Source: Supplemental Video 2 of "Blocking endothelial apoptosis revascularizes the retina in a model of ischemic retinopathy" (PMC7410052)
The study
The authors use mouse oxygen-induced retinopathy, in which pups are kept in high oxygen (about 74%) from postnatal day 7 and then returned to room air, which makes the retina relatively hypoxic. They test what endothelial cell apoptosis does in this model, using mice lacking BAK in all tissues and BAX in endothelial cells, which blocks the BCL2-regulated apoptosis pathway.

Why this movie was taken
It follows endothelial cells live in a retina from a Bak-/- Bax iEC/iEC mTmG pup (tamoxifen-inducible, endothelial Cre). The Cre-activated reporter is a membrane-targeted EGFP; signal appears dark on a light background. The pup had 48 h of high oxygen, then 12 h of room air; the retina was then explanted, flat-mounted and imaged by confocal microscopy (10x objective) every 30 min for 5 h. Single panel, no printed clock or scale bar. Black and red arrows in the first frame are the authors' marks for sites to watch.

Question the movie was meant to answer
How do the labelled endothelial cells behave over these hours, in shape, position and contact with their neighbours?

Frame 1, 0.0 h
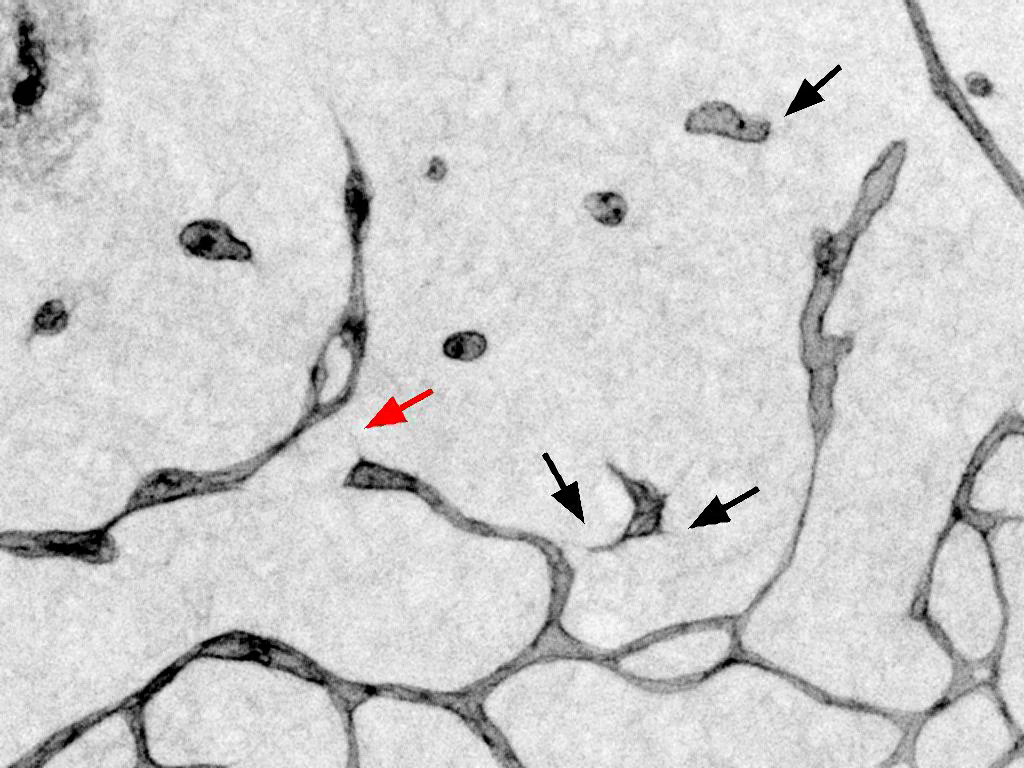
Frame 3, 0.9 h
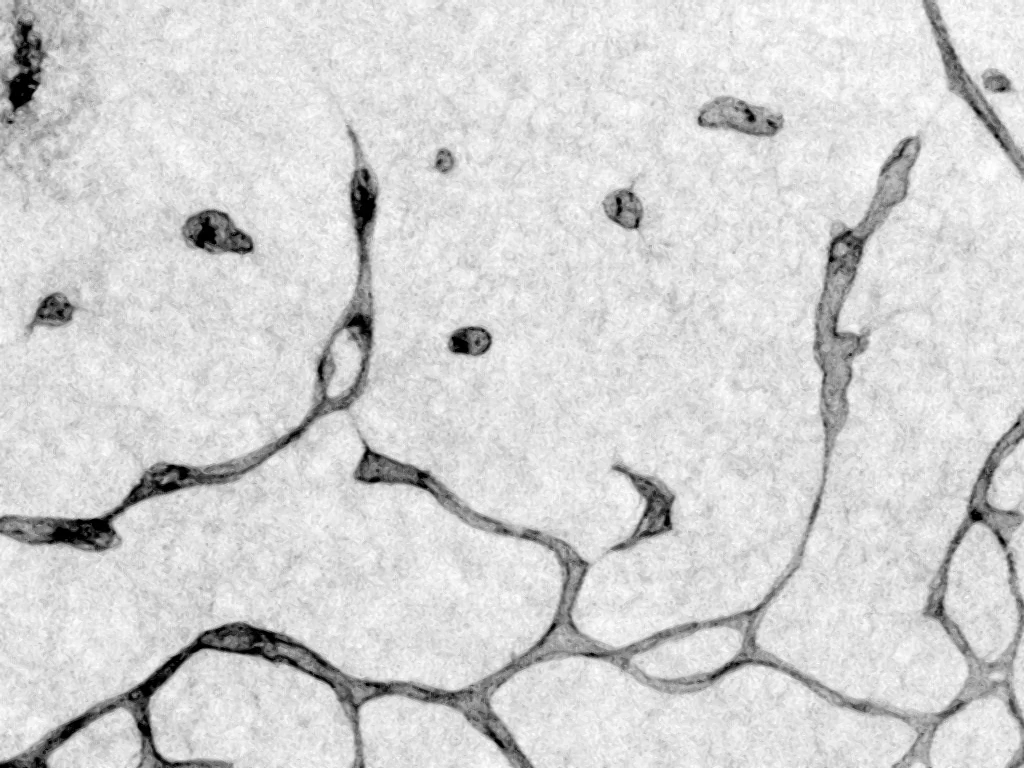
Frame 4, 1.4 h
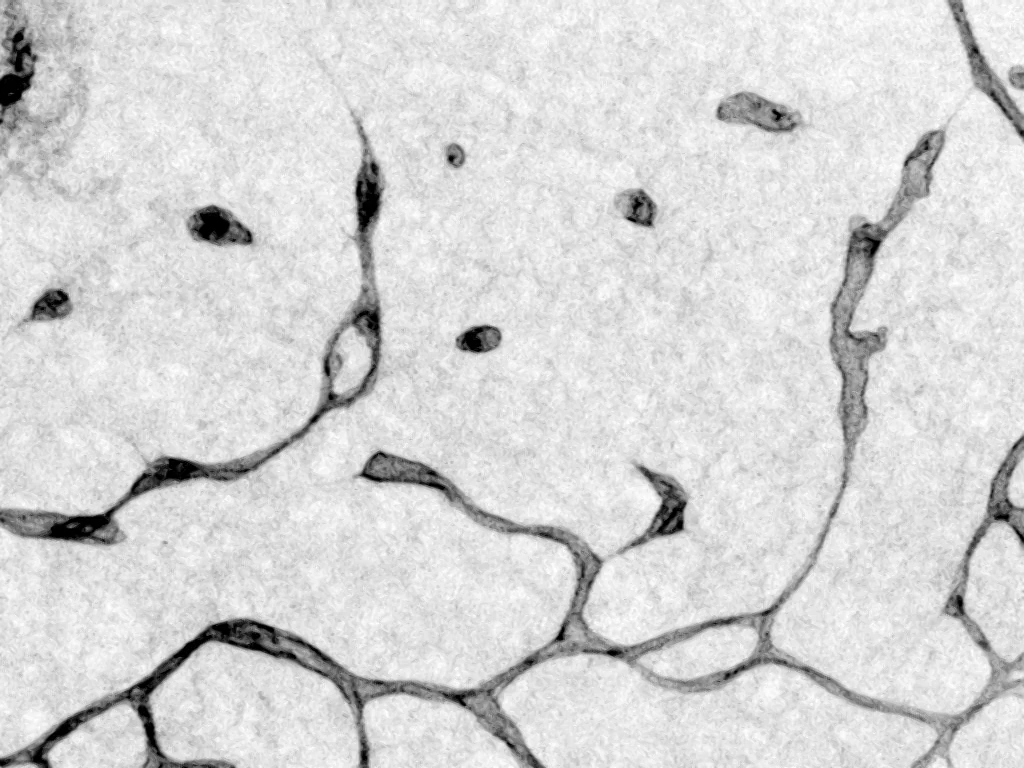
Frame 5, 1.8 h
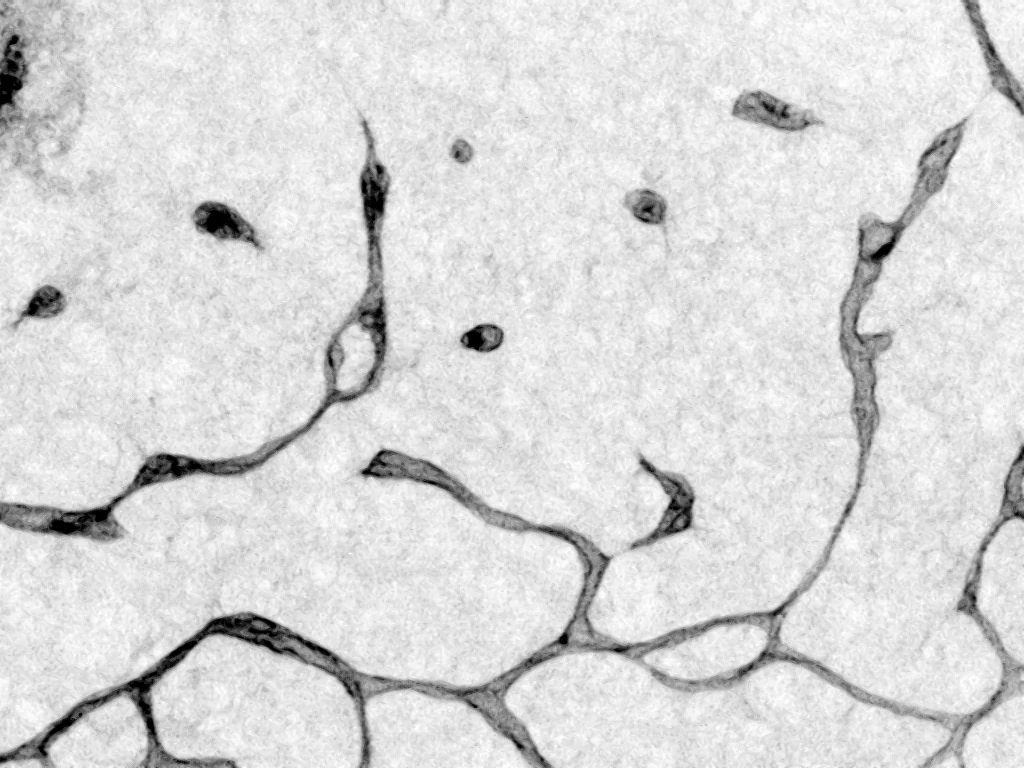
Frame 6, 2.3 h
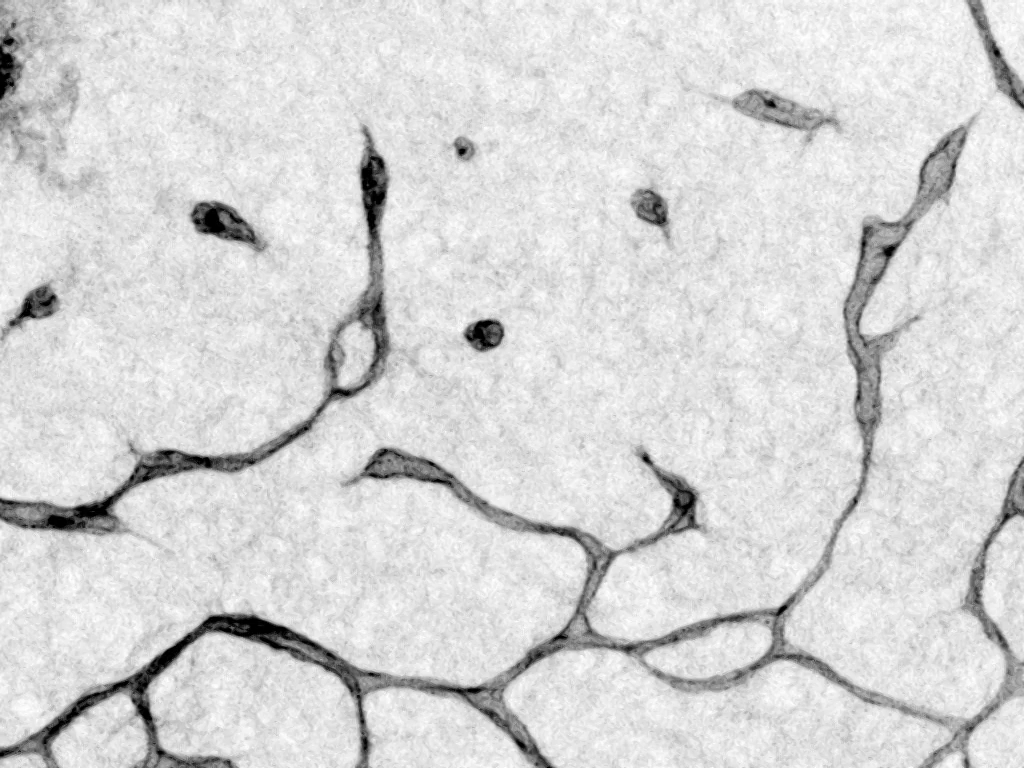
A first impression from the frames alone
A detached endothelial cell becomes a node linking two vessels and closing a new mesh. Seen: at 0 h the cell is separate, with pointed processes. Its lower process reaches the plexus branch by 0.9-1.4 h, thins at 1.8 h, then thickens and holds from 2.3 h. A second process grows from the opposite lower corner from 2.7 h and clearly reaches the neighbouring loop at 5.0 h. Allowing for drift, the body hardly moves. Established: cells stranded by hyperoxic regression usually die. Inference: a survivor can be reused as a ready-made bridge, which could rebuild a mesh faster than a new sprout growing from a vessel. The long third process pointing into avascular tissue is kept throughout, so the cell can commit on one side while still exploring on the other.

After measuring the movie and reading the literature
Stranded vessel cell links two neighbouring vessels
In one of 15 stranded vessel-cell remnants followed in three movies of oxygen-damaged mouse retina, two arms grew out over five hours to meet two nearby vessels and outline a new loop, an event the original paper already shows as an example.

What cannot be settled comes first: no z-stack, junction or lumen marker, later time point or apoptosis-competent movie exists, so whether the contacts are true junctions, become perfused, or depend on blocked apoptosis is untested here.

In this retina the capillaries have broken up, and endothelial cells that would normally die persist as islands. One spiky island, a cell or a small cluster, starts apart from the plexus. Corrected for drift and for a duplicated opening image, its lower arm nearly touches a plexus branch at 1.0 h, thins at 1.5 h, and is continuous from 2.0 h to the end. This holds at all seven thresholds but for one level at one time. A second arm then grows from the other lower corner. At 4.5 h a thread crosses the last gap to the neighbouring loop, stronger than all 200 matched empty gaps, but joined at no threshold; at 5.0 h it is joined at three of seven. A fixed-threshold mesh test never closes. The second link is therefore visible but thin, and its persistence is unknown. The third arm is kept and lengthens, unevenly, from 70 to 101 px; the body's densest point ranges over 25 px.

The target vessels are not passive outlines. The branch bulges about 14 px toward the cell before the stable link, and the loop arm kinks from 3.5 h, before the thread is detectable. Active growth and passive pulling cannot be told apart, and this is one cell.

Across three movies, by eye, 6 of 15 islands link to something by 5 h, most by faint threads that segmentation leaves open. Only 1 of 15 is joined at two vessel sites and closes a mesh. The claim 'islands become bridges' should thus be narrowed to this one.

The event is in the source paper. Figure 3G, Cluster 4, is this cell, with arrows on both processes. The text reports that isolated cells re-establish connections, the figures report unchanged cell number, low proliferation and perfusion, and the model draws many-armed islands forming a network. In rat mesentery, vascular islands left by regression were already proposed to rejoin networks by extension from both sides, without tracking. What is left is the order of events in one example. The observation is real, and the explanation is the authors' own, so I score it low.

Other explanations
1) Overlap in projection without a junction: about 10% for the left link, about 25% for the right. Needs z-stacks and junction stain; cannot be run.
2) A thread too faint to see tethered the cell from the start: about 15%. Against: the left side is open at all 7 thresholds at 0 and 0.5 h. For: a faint extension points to the branch at 0 h.
3) Host vessels contribute by bulging toward the cell: about 60% as a contribution, raised because bulging is now measured at both sites before the stable or visible link. Whether it is active growth or passive pulling by an unseen thread, or tissue deformation in the explant, is untested.
4) Drift, focus, duplicate frame or noise makes the links: under 3% left, about 5% right at 5.0 h (above all 200 control gaps).
5) Growth along an old basement-membrane sleeve: open; no collagen IV in the movie.

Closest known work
Nearest: PMC7410052 (opened), same cell, same movie, same conclusion. Left unsaid in the passages I read: the order of the two links, the retained third arm, and bulging of the target vessels.
PMC3655287 (opened): rat mesentery vascular islands arise in regression, proliferate, and fall in number in regrowth; it says islands were not tracked over time, and that incorporation likely involves extension from both island and nearby sprout. Same idea; differs in adult fixed tissue.
PMC3493275 (abstract only): islands proliferate in growing networks.
PMC4401640 (abstract only): vessel regression as anastomosis in reverse, the opposite process.
New: at most a live example of two-sided, sequential joining.

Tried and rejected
Drift as cause: rejected. Timing corrected for the duplicate. Mesh-closure by background components at one fixed threshold never closed, even at 5.0 h: counted against the strength of the right link. The first control path ended on a vessel and was invalid; replaced by 200 matched vessel-free gaps per frame. Right-path gaps of 4-16 px at 0-1 h in a check come from background noise and show that measure alone was too lenient. The automatic island count also picks up clock digits in Video 1 and fragments; these were excluded by eye. One island at the edge of the main movie (85, 978) could not be followed and was left out; two others (317, 50 in the main movie and 921, 888 in Video 3) drift to the edge and are scored unlinked as far as visible. In Video 3 the blue-arrow cell has neighbours on both sides by 5 h, but one thread was there at 0 h and no mesh closes, so it was not counted as a two-sided bridge.

